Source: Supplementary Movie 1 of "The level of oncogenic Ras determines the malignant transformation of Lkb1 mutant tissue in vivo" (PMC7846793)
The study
The authors make clones of cells in the larval eye-antennal discs that express oncogenic Ras (RasV12) at low or high level and lack the tumour suppressor Lkb1, and study how this tissue behaves.

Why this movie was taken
To follow mutant cells and basement membrane in a living animal by SiMView light-sheet microscopy. It shows the anterior end of a live 'giant' larva (13 days after egg-lay) with Ras-High/Lkb1-/- clones. Magenta: RFP in the mutant cells. Teal: Vkg-GFP, tagged collagen IV in the basement membrane of epithelia throughout the animal. Frames appear to be maximum intensity projections, one stack per 60 s. Three panels play side by side; their clocks (hours:minutes) suggest consecutive parts of one recording: left 13:29-20:08, middle 20:09-26:48, right 26:49-33:28. The white box probably marks the region of interest of the matching figure, a tracheal branch near the tumour; the movie does not label it. No scale bar.

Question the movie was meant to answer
How do the mutant cells and the collagen IV signal, especially in the boxed region, behave over many hours?

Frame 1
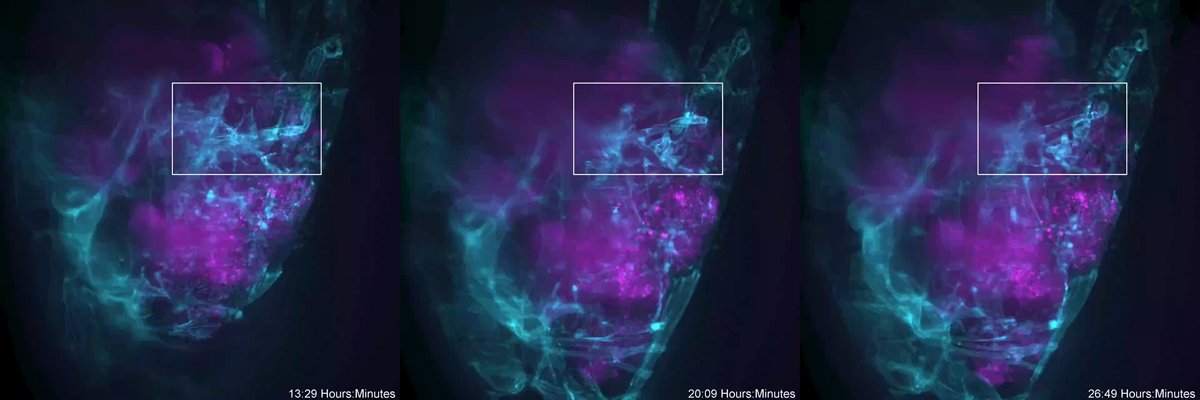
The tumour sits in the head of a living larva, where mutant cells meet the collagen IV sheets that normally confine epithelia. Each eye-antennal disc is an epithelial sac resting on basement membrane. In other work, fat body supplies most larval collagen IV, which circulates in hemolymph and is built into the coats of discs, muscles and tracheae. RasV12 drives growth and survival signalling, while Lkb1 loss removes a kinase controlling polarity and energy balance. At 13 days the animal is well past normal pupariation, probably because the overgrown discs delay it, giving the tumour extra time to grow. The recording asks whether these cells stay confined or breach and remodel matrix, particularly around the boxed, probably tracheal, branch.

At 13:29 the RFP-positive tissue already forms large masses across the anterior. Diffuse RFP probably comes from deeper tissue, while the discrete puncta could be single cells, fragments or debris taken up by hemocytes. Vkg-GFP outlines tubes and strands around the mass, with a dense branched meshwork in the box. By the later panels' starts, at 20:09 and 26:49, that meshwork is sparser and rearranged, suggesting remodelling, though larval movement could contribute. Overlap in projection cannot prove invasion.

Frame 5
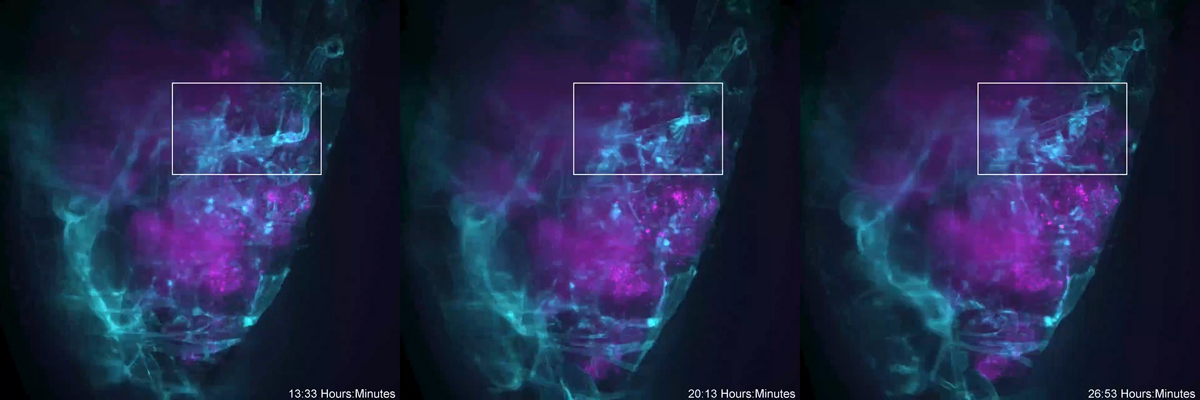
The larva is moving its head, and tumour and matrix are carried along with it. In the 13:29 panel, most of the shift comes within the first two minutes. The anterior end extends, collagen-coated strands near the tip spread out, and a bright Vkg-GFP spot appears at the flank, followed by slower settling. The 26:49 panel stays fairly calm until a similar shift around 26:52, when the collagen-lined structure on the opposite side bends and the boxed strands realign. The 20:09 panel barely changes. Body-wall or head muscles, working against hemolymph pressure, are the likely drivers. Collagen turnover, tumour growth and cell migration would all be too slow to displace so much tissue in a minute.

Posture explains part of the difference between panels, since by 13:33 the first panel's head tip already resembles its 20:09 arrangement. It does not explain the boxed branch. There the first panel keeps a broad, bright, continuous Vkg-GFP tube that bends at its outer end and meets a smooth trunk, whereas the later panels show a narrower tube and a folded trunk, so a lasting change in matrix remains a live possibility. The RFP masses keep their overall extent, with no visible spread.

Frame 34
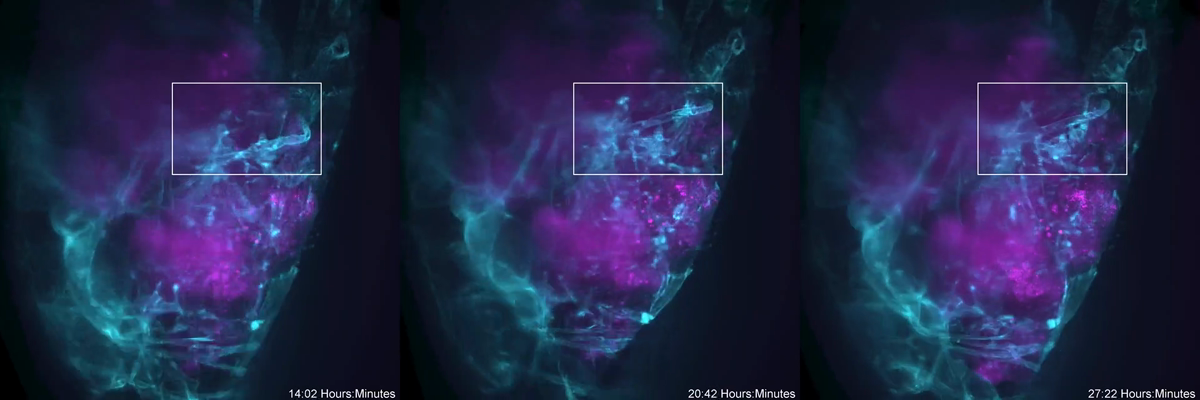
The larva repeatedly retracts and re-extends its head, and the collagen network and tumour deform and recover with it. In the first panel the anterior tip is pulled in at 13:38, extended again by 13:47, drawn back at 13:52-13:57 and out once more at 14:02. The second panel makes shallower cycles, with the tip eased back at 20:14-20:16 and 20:34-20:38, out at 20:40-20:41, then sharply retracted at 20:42, which hides the small RFP-positive patch near the tip; this need not mean those cells were lost. The third stays comparatively steady. Head-retractor muscles and hemolymph pressure probably drive these cycles.

Vkg-GFP strands around the tip fold and straighten without obvious tearing, as expected of crosslinked collagen IV anchored to tissues. The boxed meshwork gathers into a narrower band between 13:57 and 14:02, and the second panel's shifts around 20:37. Both coincide with head movement, so strain or rotation explains them better than degradation. The main RFP masses keep their extent, giving no evidence of invasion over this half hour.

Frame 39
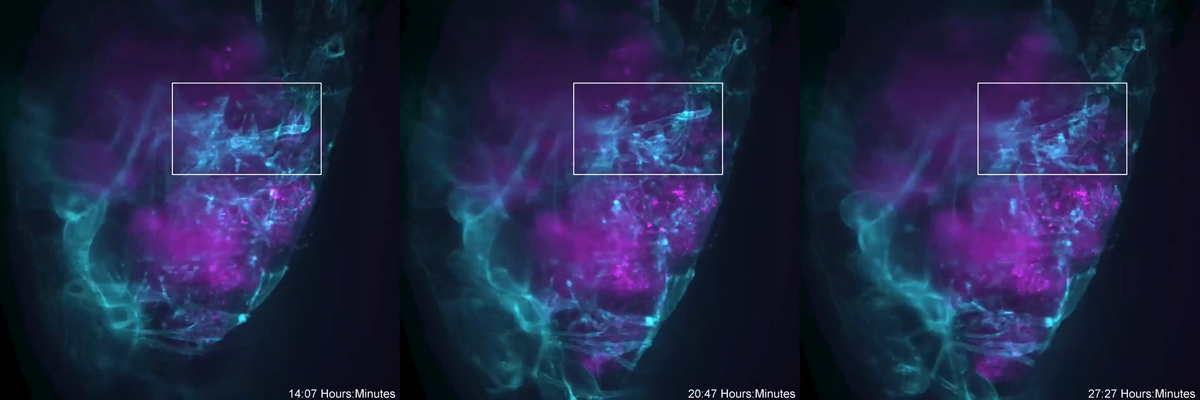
The larva goes through further head-retraction cycles, and these test whether the changes in its collagen are reversible. In the first panel the anterior end shortens between 14:02 and 14:03, partly re-extends and holds through 14:06, then pulls back again by 14:07. The collagen-lined wall beside the tumour bows and folds into loops, and the strands across the tip bunch together, as expected if muscle pull rather than matrix turnover moves them.

The boxed Vkg-GFP strands, a narrow band at 14:02, reopen into a broader branched mesh from 14:03 and are fully splayed at 14:07. That recovery supports strain or rotation and argues against collagen loss as the cause of the narrowing. In the second panel the small RFP-positive patch near the tip, hidden by the retraction at 20:42, returns over 20:43-20:45 as the head re-extends, so those mutant cells were only concealed.

The third panel shifts only slightly. The main RFP masses keep their extent, and five minutes is too short to judge growth or invasion.

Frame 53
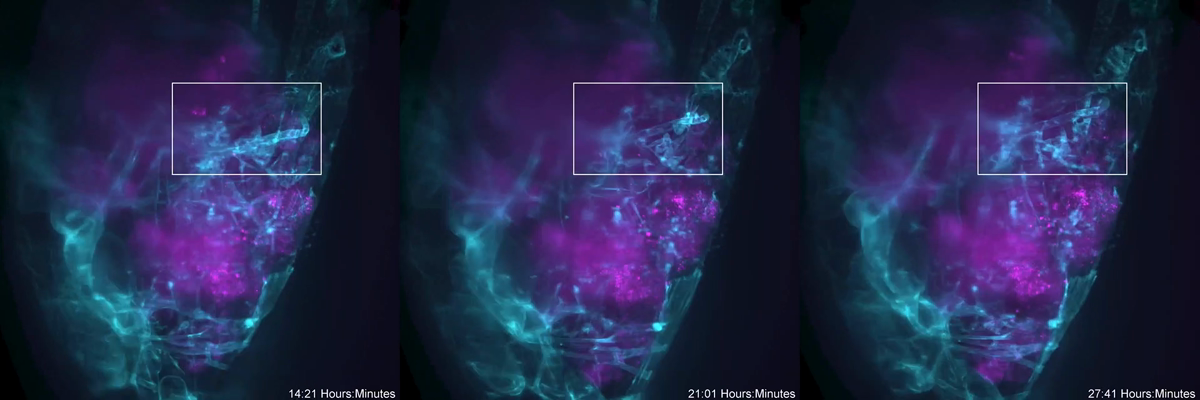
The larva keeps moving its head, and the collagen-coated structures in the box respond as a flexible, tethered network. In the first panel the anterior end extends by 14:12, eases back by 14:14, holds through 14:19 and extends again by 14:21. With that last extension, the tangled boxed Vkg-GFP strands resolve into one straight tube with fine side strands. This fits a tracheal branch, sheathed in basement membrane, being pulled taut or turned into view.

In the second panel the boxed mesh thins by 20:52, recovers by 20:54, and thins again between 20:59 and 21:01. The earlier recovery argues against lasting collagen loss; the later thinning is probably the same effect. Outside the box, the probable tracheal trunk is smooth and runs straight into the bright outer end of the branch throughout the first panel, but is closely folded across its width in every frame so far of the second and third. Posture does not undo that difference, so the trunk has probably lost tension at some time between the panels.

The main RFP-positive masses move with the surrounding tissue and keep their overall extent. A small RFP spot in the first box comes and goes with the cycles, including 14:03-14:07 and 14:21, so it is not evidence of migration.

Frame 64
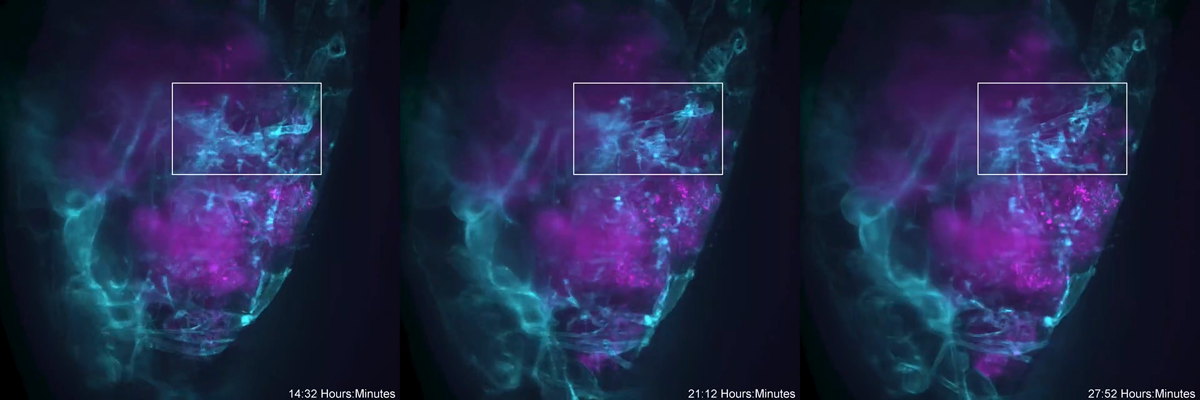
The second panel now answers a question left open earlier: the sparse boxed collagen at 21:01 was a reversible state. The Vkg-GFP strands stay thin through 21:05, refill into a dense branched mesh by 21:07 and largely hold it to 21:12. In that same step the collagen-lined wall beside the tumour shifts, strands near the head tip open into a ring, and a beaded strand appears along the tumour's flank. So many structures changing together within two minutes points to muscle-driven repositioning, not new collagen deposition.

In the first panel, the anterior end draws back by about 14:25, and the taut boxed tube gives way by 14:28-14:32 to a splayed mesh, as expected if tension on a tracheal branch eases or it rotates. The third panel changes little until a modest realignment near 27:52.

The RFP-positive masses shift and deform with these movements without net spread. The RFP puncta near the flank remain clustered, giving no clear sign of independent migration.

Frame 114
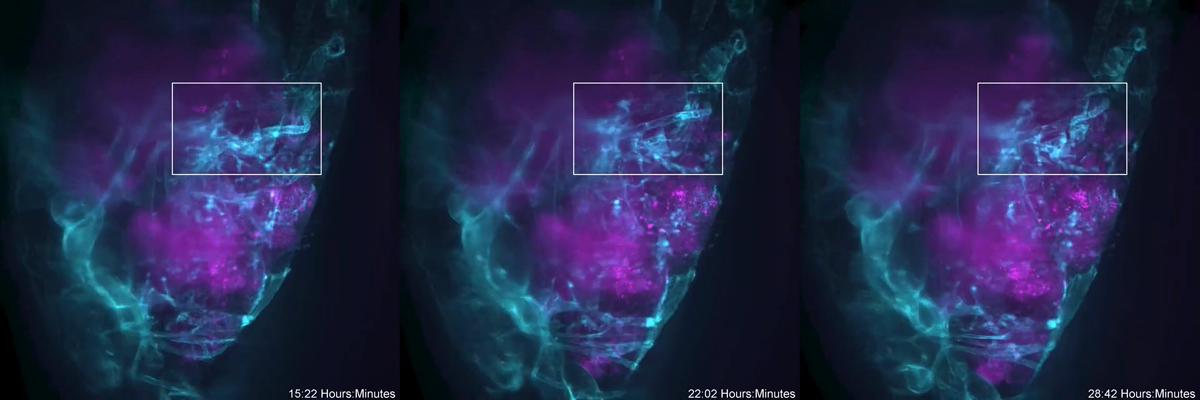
The larva now switches repeatedly between a few recurring postures, and its collagen-coated tissues return to much the same shapes each time. In the third panel, the Vkg-GFP-lined wall beside the tumour is smooth at 27:52, 28:09 and 28:25 but folded around a small opening at 28:00, 28:17, 28:34 and 28:42. Returning to the same fold suggests that muscle contraction bends an intact, elastic matrix at a fixed compliant site, probably where it is anchored to neighbouring tissue.

The boxed tube straightens in that panel at both 28:25 and 28:42, once with the wall smooth and once with it folded, so the probable tracheal branch does not simply follow the wall; local pull or rotation may also act on it. In the second panel the boxed mesh thins at 21:37 and is back by 21:45, again reversible.

The RFP-positive masses ride along without net spread. Fifty minutes of cycling leaves no lasting collagen loss or invasion visible here, though slow remodelling could be hidden beneath it.

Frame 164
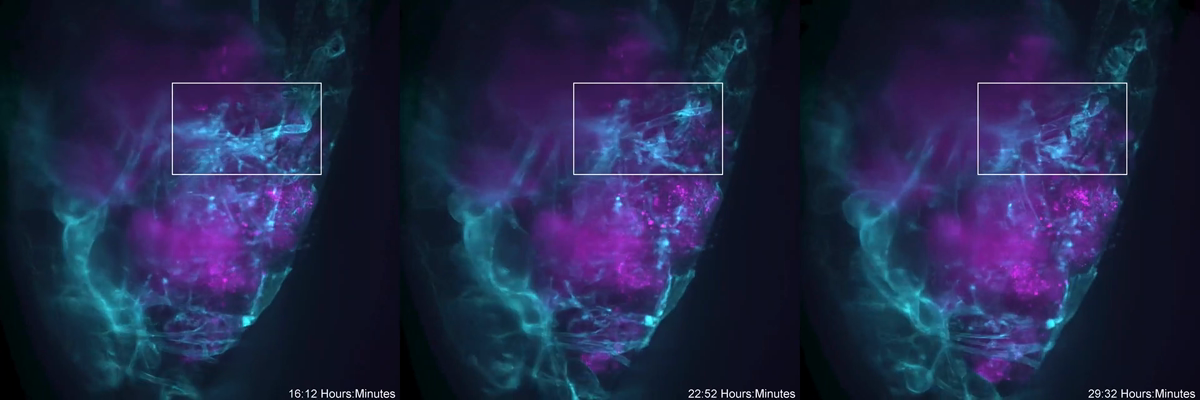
The larva holds a few postures for long stretches, which helps separate quick movement from slow change. In the first panel the collagen-lined wall is folded around a loop at 15:30-15:39, drawn smooth with the head-tip strands bunched at 15:47-15:55, and folded again by 16:04, so muscle pull still deforms the matrix reversibly. In the second panel the boxed tube's bright outer end carries a splayed tuft of fine Vkg-GFP fibres at 22:02 and still does at 22:52, as it has since 20:09. The first panel's tube has no such tuft in any posture, so the fibres look like frayed or detached matrix rather than a passing view.

Mutant tissue differs too. RFP signal beside the tumour has crept up through the first panel to 16:12, is denser throughout the second and sits in a broader RFP-positive area in the third. Mutant tissue may be accumulating there over hours by growth, spread or fragment uptake, although slow rotation could expose it. A few puncta at the inner edge of that flank brighten from 15:30 and fade by 16:12, too ambiguous to call migration.

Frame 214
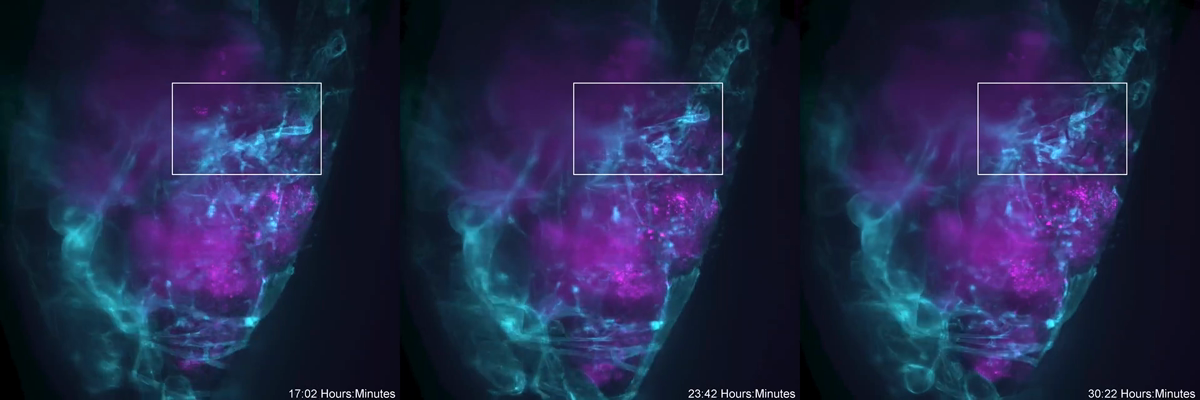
The larva keeps cycling through the same head postures, and the frayed outer end of the boxed branch in the second panel does not recover with them. At 23:00, 23:30 and 23:42 the probable tracheal tube still ends in a bright Vkg-GFP stub with fine fibres splayed from it, although their spread varies with each movement. Elastic strain should relax as the head returns, so this part of the matrix has probably come loose from its anchorage; the movie does not show what loosened it. In the third panel, head retraction smooths the collagen-lined wall at 29:49, and its familiar folded opening is back by 30:05, so the matrix there is still elastic and anchored.

One change outlasts a cycle: a Vkg-GFP ring beside the folded trunk outside the box is sharp at 29:57 and fainter by 30:22. It is probably a tube or sac turned into view, since new basement membrane would hardly form a complete ring in eight minutes.

The RFP-positive puncta cluster within the main tumour mass looks more distinct at 23:42 than at 22:52, resembling the third panel. Local accumulation of mutant cells or fragments is possible, but the extended head could also expose them; the masses' overall extent is unchanged.

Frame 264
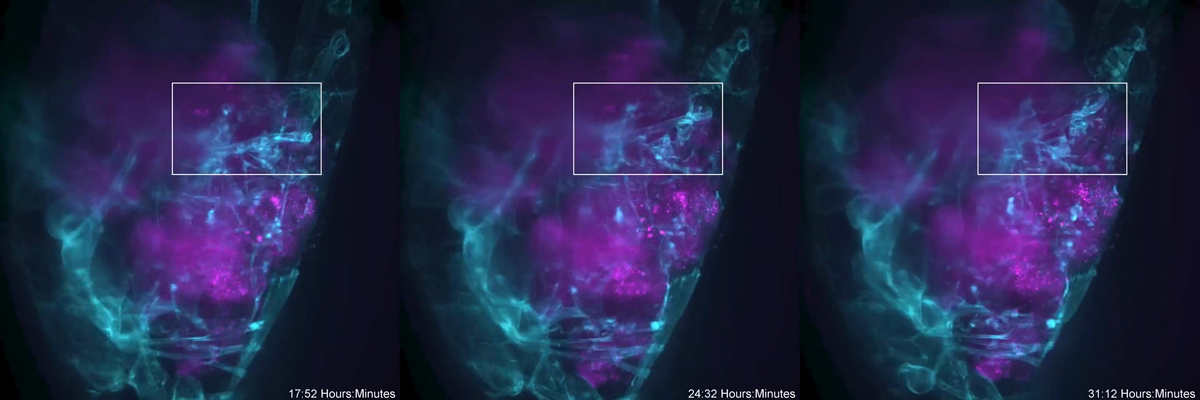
The larva is still cycling its head, and the loosened collagen on the second panel's boxed branch now changes shape for longer than a cycle. The fine Vkg-GFP fibres that splayed from the tube's outer end at 23:42 gather by 24:10 and hang beside the tube as a compact clump at 24:32, as if the matrix is slipping off or contracting. The third panel holds a denser clump in the same place from 30:22 to 31:12, beside a tube that is now dim. Slow displacement or breakdown of the sheath would fit this better than rotation, which should reverse with posture.

In the first panel the branch is still bright and continuous, drawn into a straight tube by 17:44, with an open-looking end at 17:52. The RFP puncta low in the main tumour mass there blur as the anterior end retracts at 17:10, sharpen by 17:19 as it re-extends, and form a distinct cluster at 17:44-17:52. Mutant cells could not plausibly accumulate and disperse that fast, so the sharper cluster I noted at 23:42 is weak evidence for accumulation. The denser flank puncta in the later panels remain the better candidate for slow change, though rotation is not excluded. The Vkg-GFP ring outside the third box is no longer distinct at 31:12, supporting a structure turned in and out of view.

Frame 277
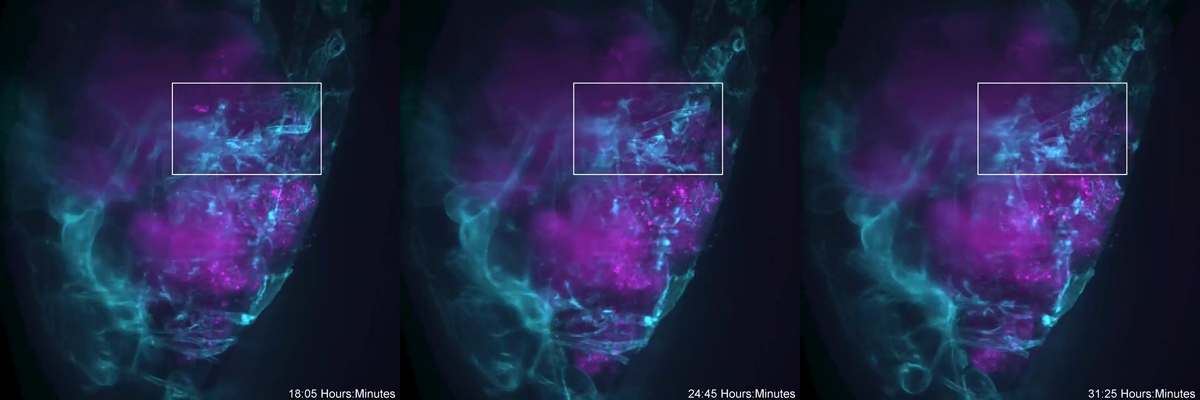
The larva's head posture now switches within minutes, and the boxed branch largely follows it. In the first panel the Vkg-GFP tube stays straight from 17:52 to 17:56, splays into a branched mesh at 17:59 as the strands across the head tip bunch up, straightens again at 18:01 as they spread, and is a mesh once more at 18:03-18:05. Its bright outer segment remains whole throughout. Two complete reversals in minutes fit changing tension on, or rotation of, a probable tracheal branch, not collagen degradation and rebuilding. The coupling is loose, since at 17:54 the tip strands have already bunched while the tube is still straight.

The third panel contrasts with this. Its collagen clump stays beside the outer end from 31:12 to 31:25 and only a dim, straight tube shows next to it, so posture does not restore the continuous bright sheath seen in the first panel.

The low cluster of RFP puncta dims at 17:56 with the tip extended and is distinct at 17:59 with it drawn back, so my simple link between its sharpness and head extension was too neat; depth or rotation probably matters too. The mutant masses show no net spread.

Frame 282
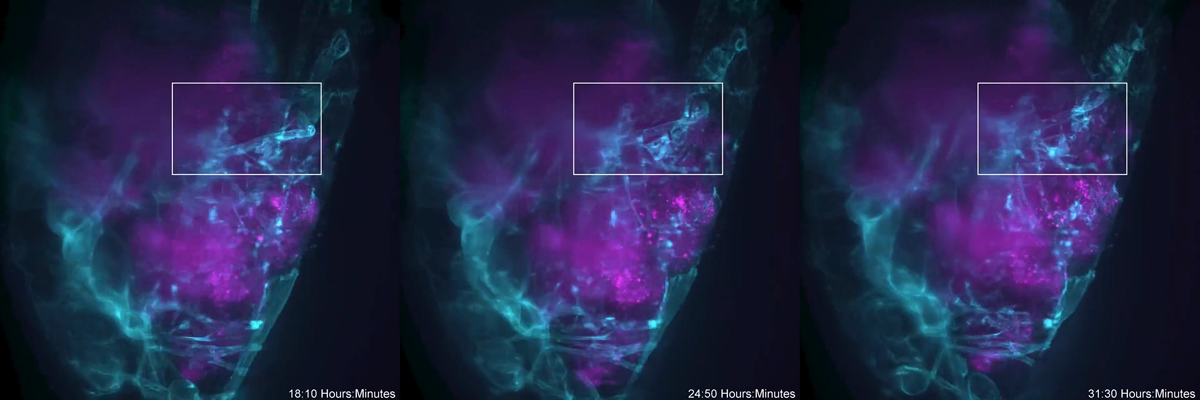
The larva makes two quick head extensions in the first panel, and the boxed branch straightens with each. At 18:07 the anterior end extends, the strands across the tip spread, and the Vkg-GFP tube in the box draws into a straighter line. By 18:09 the head is drawn back and the mesh returns, and at 18:10 both extend again. The beaded Vkg-GFP strand on the tumour's flank becomes less distinct with each extension and is clear again at 18:09, so it is probably matrix folding or turning in and out of view. Muscle and hemolymph pressure acting on an elastic, tethered matrix explain such one-minute reversals, whereas collagen turnover would be too slow.

The second panel is steady until 24:48, when the tip strands straighten and RFP puncta sharpen together, and it keeps that posture to 24:50. The trunk outside its box stays closely folded and the collagen clump still hangs beside the boxed tube, so neither yields to extension. In the third, the boxed mesh thins modestly by 31:30, which is not evidence of degradation.

The low RFP cluster stays distinct in both head positions in the first panel, so extension alone does not control its visibility. The mutant masses show no net spread.

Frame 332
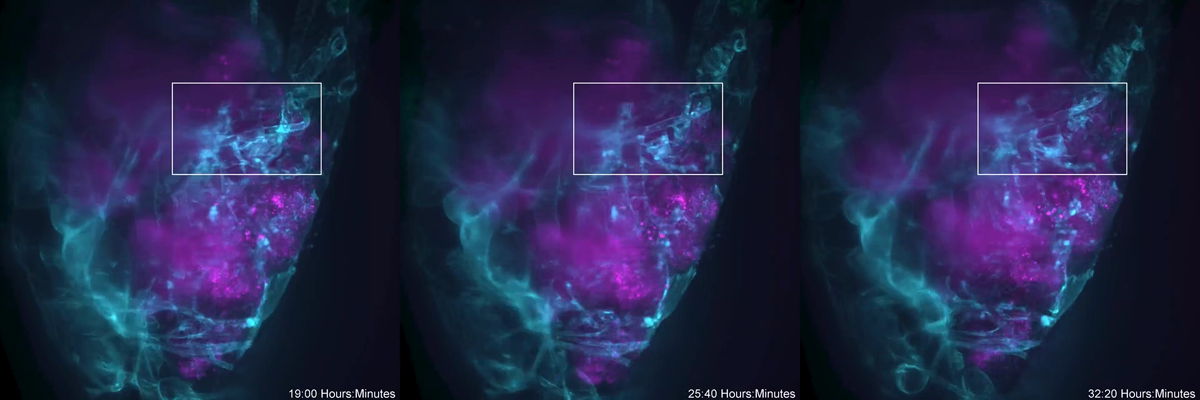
The boxed branch gives way in the first panel, and this change does not reverse. At 18:20 its broad Vkg-GFP tube still runs unbroken from the inner meshwork to the bend where it meets the smooth trunk. At 18:21 the larva makes its strongest head retraction for more than an hour, and in that one minute the bright sheath shortens to a stub with frayed fibres, a thin, pale tube spans the gap inward, and the end of the trunk crumples. The head re-extends by 18:22, yet the straight bright sheath and trunk connection have not returned by 19:00, while the collagen-lined wall on the other side keeps its form. Muscle pull probably tore or slipped matrix that was under tension and perhaps already weakened; the movie does not report whether proteases or mutant cells weakened it. A twist of the branch is possible but should have reversed.

The flank's RFP signal steps up at the same retraction and stays higher, so released tissue probably shifted and exposed more mutant cells there.

In the third panel the wall folds at 31:38-31:47, is smooth by 31:55, folds at 32:12 and smooths by 32:20, with the low RFP puncta crisper in the folded states. Matrix there remains elastic and attached.

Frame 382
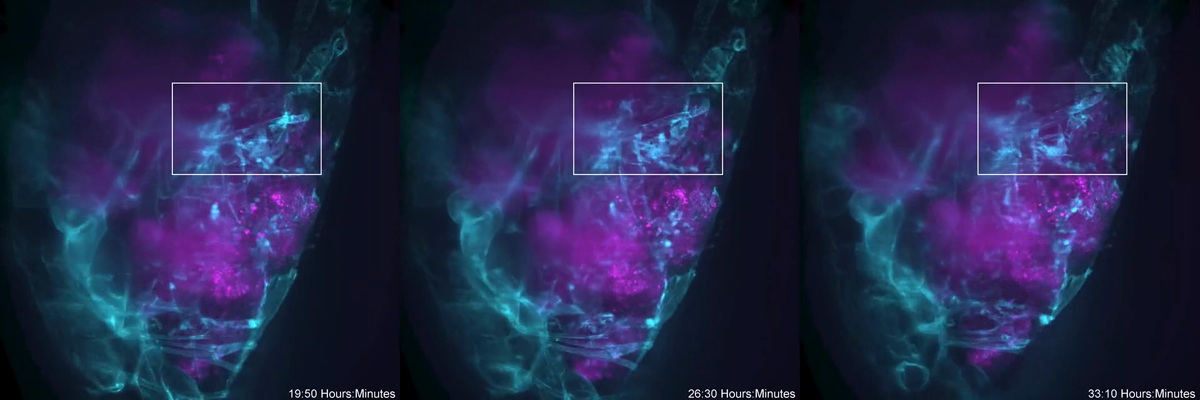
The first panel's boxed branch still moves with the head but does not regain its earlier continuous form. The outer stub lies straighter at 19:17, buckles at 19:25 and straightens at 19:33, yet a tuft of Vkg-GFP fibres stays at its inner side and only a faint tube continues inward. The trunk beyond it is shorter and slack, with transverse creases. This fits a sheath that gave way at 18:21 and left the trunk with less pull on it; fifty minutes brings no visible repair.

The larva holds one posture for about half an hour in the third panel, then moves again. From 32:20 to 32:53 the mutant masses and the collagen around them barely differ, so the tissue is fairly stable between movements. By 33:02 the Vkg-GFP strands across the head tip draw into straighter lines, the boxed mesh thins and the low RFP cluster shifts and brightens. By 33:10 the mesh has partly refilled and the wall beside the tumour is ruffled. Such quick, joint changes again point to muscle pull, not to collagen turnover or migration.

Flank RFP signal in the first panel is about the same at 19:50 as at 19:00, so the step at 18:21 has held, as expected if tissue was repositioned rather than cells arriving steadily. No net spread of the mutant masses is visible, though slow growth in depth could be missed in projection.

